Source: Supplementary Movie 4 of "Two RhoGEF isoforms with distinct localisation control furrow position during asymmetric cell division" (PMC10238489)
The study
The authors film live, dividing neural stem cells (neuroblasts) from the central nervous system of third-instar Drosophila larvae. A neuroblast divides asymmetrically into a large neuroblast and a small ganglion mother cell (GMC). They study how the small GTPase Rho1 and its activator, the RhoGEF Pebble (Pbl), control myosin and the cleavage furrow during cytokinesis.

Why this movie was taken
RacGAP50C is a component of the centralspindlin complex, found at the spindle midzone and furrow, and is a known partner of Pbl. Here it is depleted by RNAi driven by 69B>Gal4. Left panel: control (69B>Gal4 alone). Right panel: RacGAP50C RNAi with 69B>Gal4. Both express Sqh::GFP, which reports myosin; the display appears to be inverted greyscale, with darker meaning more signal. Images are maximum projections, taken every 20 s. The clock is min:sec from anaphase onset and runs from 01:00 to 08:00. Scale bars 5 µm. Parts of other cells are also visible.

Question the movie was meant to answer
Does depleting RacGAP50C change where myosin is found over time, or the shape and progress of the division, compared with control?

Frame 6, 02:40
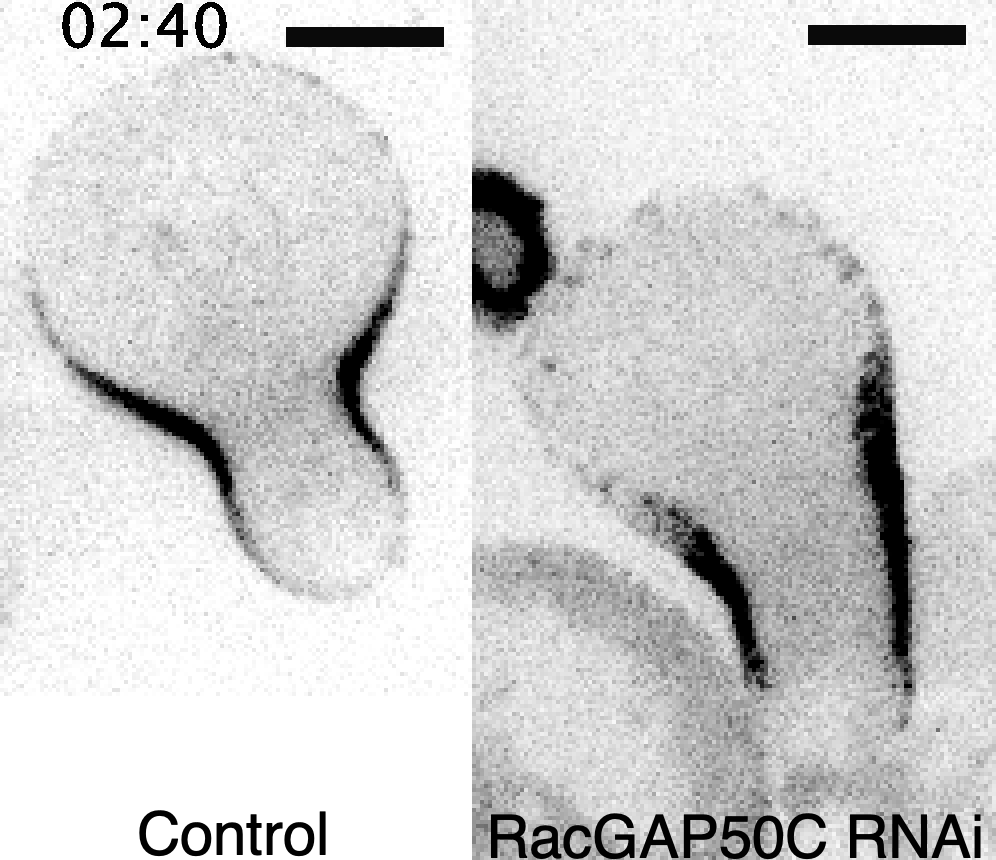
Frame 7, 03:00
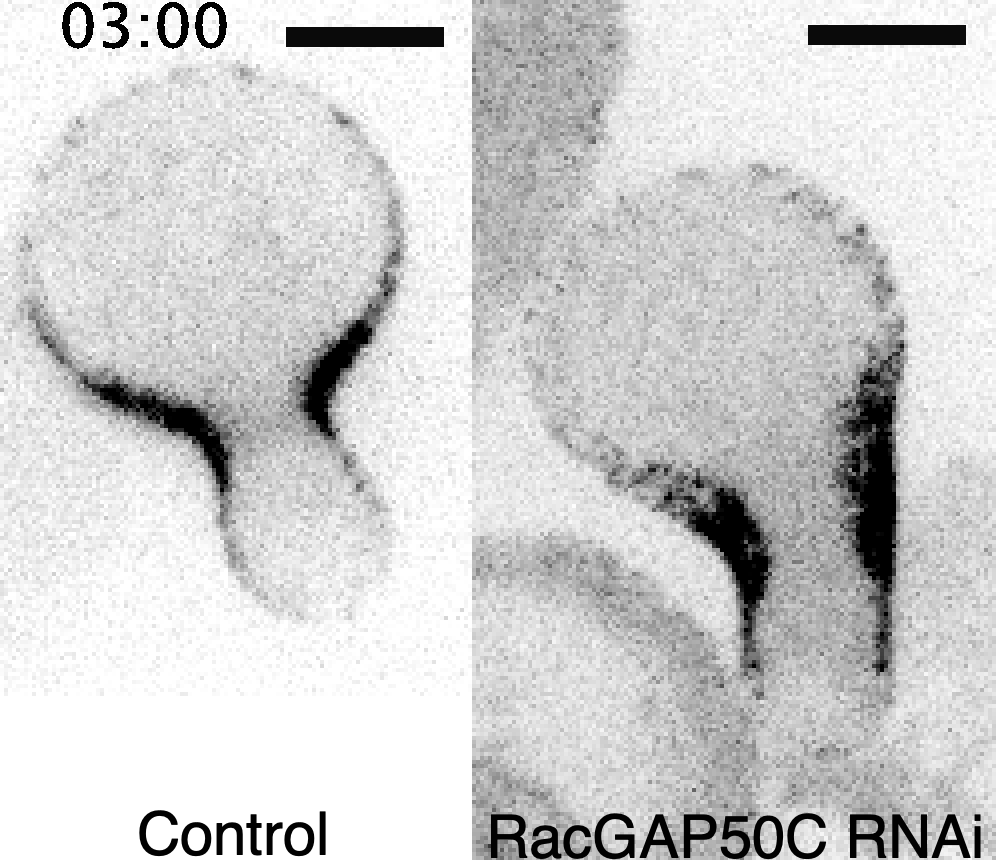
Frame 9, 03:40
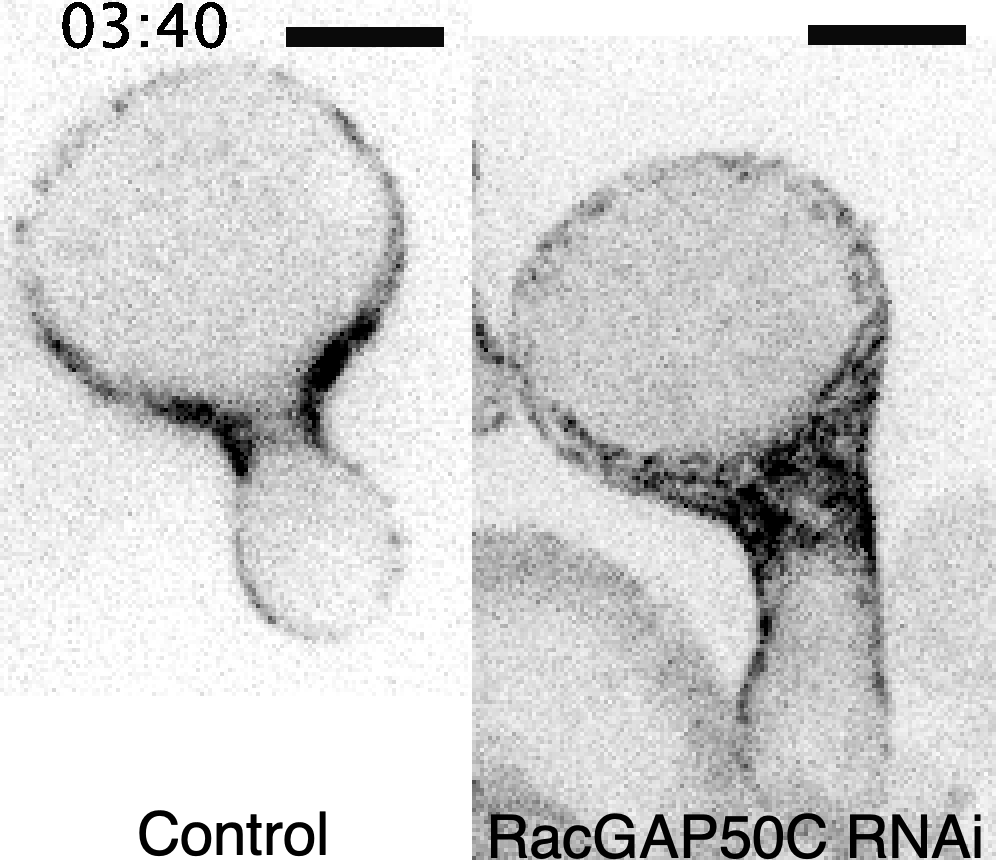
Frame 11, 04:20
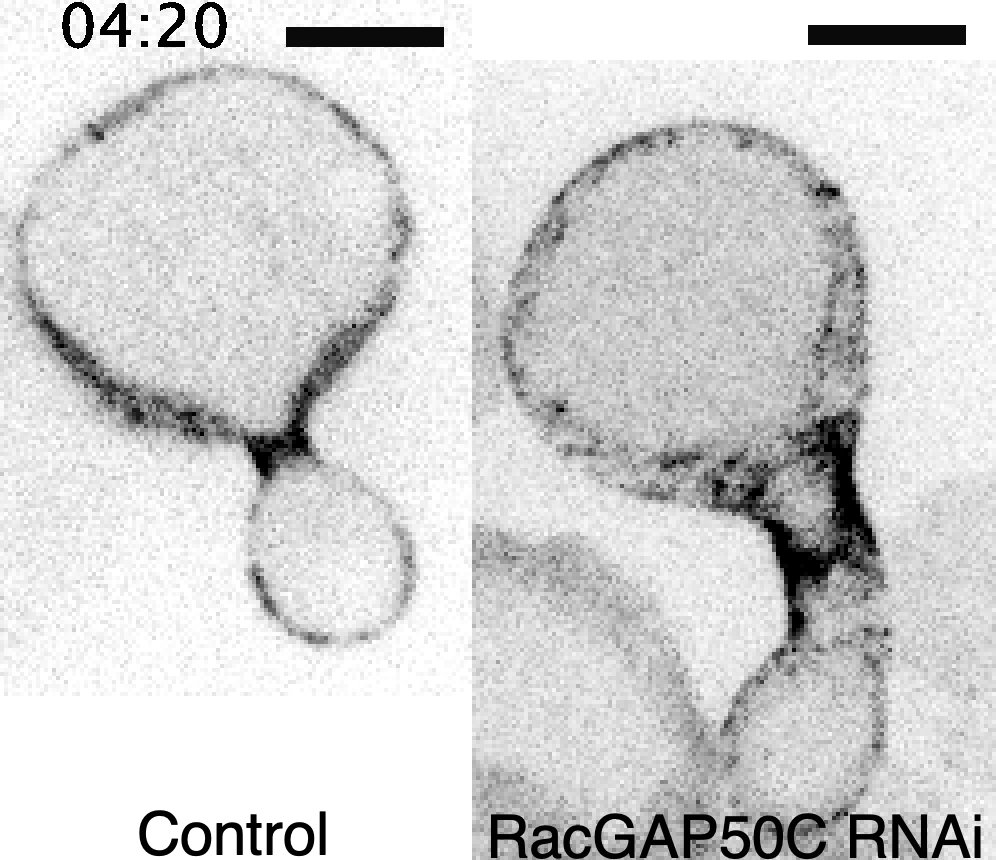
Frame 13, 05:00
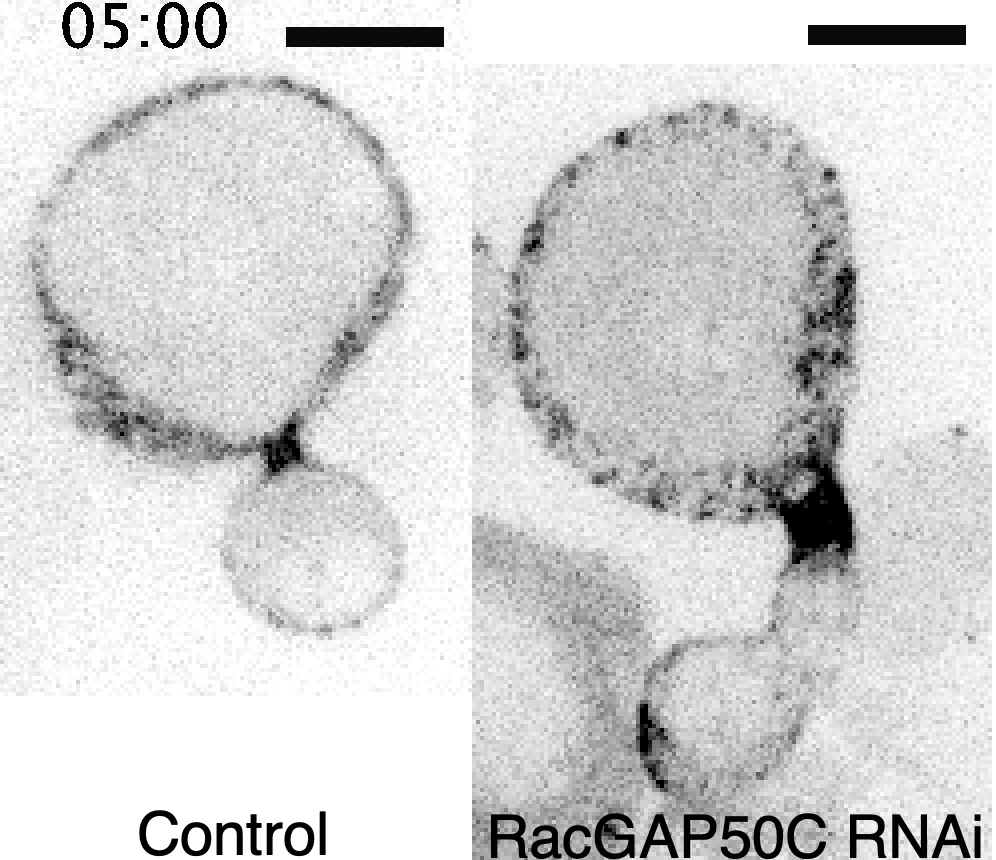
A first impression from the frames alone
Myosin returns to the neuroblast cortex before the depleted furrow has become compact. Seen: by 03:20–04:20 patchy Sqh::GFP surrounds the depleted neuroblast while its neck is still wide and mesh-like. In the control, cortical return is strongest when the neck is nearly closed. Established: in wild-type neuroblasts myosin leaves the ring and spreads outward during ingression. Inference: the spread may follow a cell-cycle timer or loose retention at the furrow, and may not need a tight ring. Loss of myosin into the cortex could itself weaken the furrow. Different display levels prevent comparing amounts.

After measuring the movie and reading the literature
Myosin spreads outward while depleted furrow stays wide
In one filmed fly neural stem cell lacking RacGAP50C, the motor protein myosin spreads over the cell surface at nearly the control's time although the slow cleavage neck is still wide; the source paper already shows this cell and offers an explanation.

Two tests of cause could not be run: photoconverting furrow myosin in depleted cells, and plotting spread onset against time and neck width in many cells. What follows rests on 1 depleted and 1 control cell.

As a neuroblast divides, myosin leaves the poles, gathers at the furrow, and part of it then spreads back over the cortex. The first reader saw this return in the RacGAP50C-depleted cell while its neck was still wide. That is correct.

Each cell was compared with its own cytoplasm, because contrast differs and the furrow is saturated. In the depleted cell the apical cortex rose from about cytoplasm level at 03:00 to 1.74 times it at 04:00 and 1.83 at 04:20, fading by 05:20. The control rose from 1.03 at 03:20 to 2.41 at 04:40. The neck at 04:00 was about 3.6 µm in the depleted cell and 1.8-2.5 µm in the control. Near-full enrichment therefore coincides with a wider neck after depletion.

Several measurements narrow this. The control rise also begins at a 3-4 µm neck; only its peak comes when the neck is nearly shut. A second tracing shows almost no onset difference. The depleted cell's peak ratio is lower, not higher. The 30 s lead in rise and fall is only one or two frames.

In Movie 3, the one Pbl-B-only cell also carries strong cortical myosin above a wide neck; Pbl-A-only and pblMS cells show little or no polar return. Supplementary Fig. 6a shows another Pbl-B cell with this pairing, but with clear spread only by 5:00. That speaks against a fixed timer, as does the authors' remark that onset varies between cells.

The source paper covers the rest. Fig. 5b is this pair; the text describes a wide furrow, then extensive cortical enrichment and slower ingression. Across cells the cortex/furrow ratio rises (17 control, 34 RNAi), while enrichment over cytoplasm does not (18, 31). Its model, that broad Pbl-B activity dilutes furrow myosin and slows the furrow, is the reader's last inference. Supplementary Fig. 7 reports only polyploidy. Earlier work showed in cells with intact RacGAP50C that ring myosin supplies the cortex, starting at mid-closure and requiring Pebble.

Outflow from the ring, Pbl-B as the driver and cortical loss as a cause of slow closure are thus untested here. Loose retention by an unfocused ring fits equally well.

Verdict: a real observation in one cell, already shown and largely explained; onset against neck width remains unplotted.

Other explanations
1. Loose retention: an unfocused ring leaks myosin earlier. For: 20-30 s earlier half-rise, mesh-like neck, higher cortex/furrow ratio in print. Against: one pair; onset difference nearly vanishes in a check. Compatible with the main account. About 0.35 as a contributor; untested.
2. Cortical loss itself slows the furrow; this is the paper's model. For: they coincide, and the necks are alike at 02:40 and diverge clearly only from 03:40-04:00, after cortical rise. Against: at 03:00 the RNAi neck is already slightly wider (4.9 versus 4.2 µm), before a clear rise, and correlation is not cause. About 0.4; untested.
3. Cell-to-cell variation or an anaphase-onset error of one or two frames. For: rise, fall and nuclear clearing all come earlier in RNAi; onset varies between cells. Explains the 30 s lead, not the wide neck. About 0.5 for the lead.
4. New recruitment from cytoplasm. Photoconversion in normal cells argues against it but does not exclude a part. About 0.2; untested here.
5. A polyploid or otherwise abnormal cell: RNAi brains have over half polyploid mitotic cells, but Methods say diploid neuroblasts were observed and the cell's size resembles the control. About 0.05.
6. Display, projection or focus artefact. Contrast differs and the furrow saturates, but a within-cell ratio rises and falls over many frames in two tracings. Below 0.05 for the main observation.

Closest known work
Nearest: PMC10238489 (source; opened): same cells and effect, with numbers; left over is only onset against furrow diameter and time.
PMC5569077 (opened): efflux at mid ring closure, ring photoconversion, Pbl dependence, similar onset time with normal (n=57) or trailing (n=84) chromatids; duration tied to nuclear envelope reassembly. RacGAP50C not depleted in the parts read.
PMC4544045 (opened): tum/RacGAP50C or pav RNAi neuroblasts constrict slowly but finish; efflux timing not reported in passages read.
PMC5680339 (opened): Tum/Pav loss and earlier myosin flows, with photoconversion; furrow assembly, not later efflux.
PMC5177604 (abstract only): ECT2 membrane association, not midzone recruitment, essential for cytokinesis.

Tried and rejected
Ray-based edge detection strayed outside the faint control dome. Threshold outlines merged with neighbours. Neck routines in checks caught noise or background; replaced by hand-placed lines with overlays. Rim numbers for pblMS and Pbl-A+B in a check rejected because the edge lay on neighbours; these cells were judged by eye and from the paper's plots. Pbl-B values after about 04:20 in a check are noisy near the frame edge. Wild-type Movie 1 ratios are inflated by near-zero displayed cytoplasm; timing only. Absolute amounts and cortex/furrow ratio rejected (saturation, unequal display). A fixed cell-cycle timer was considered and weakened by a check. No search hit addressed efflux timing versus ring diameter after centralspindlin loss.

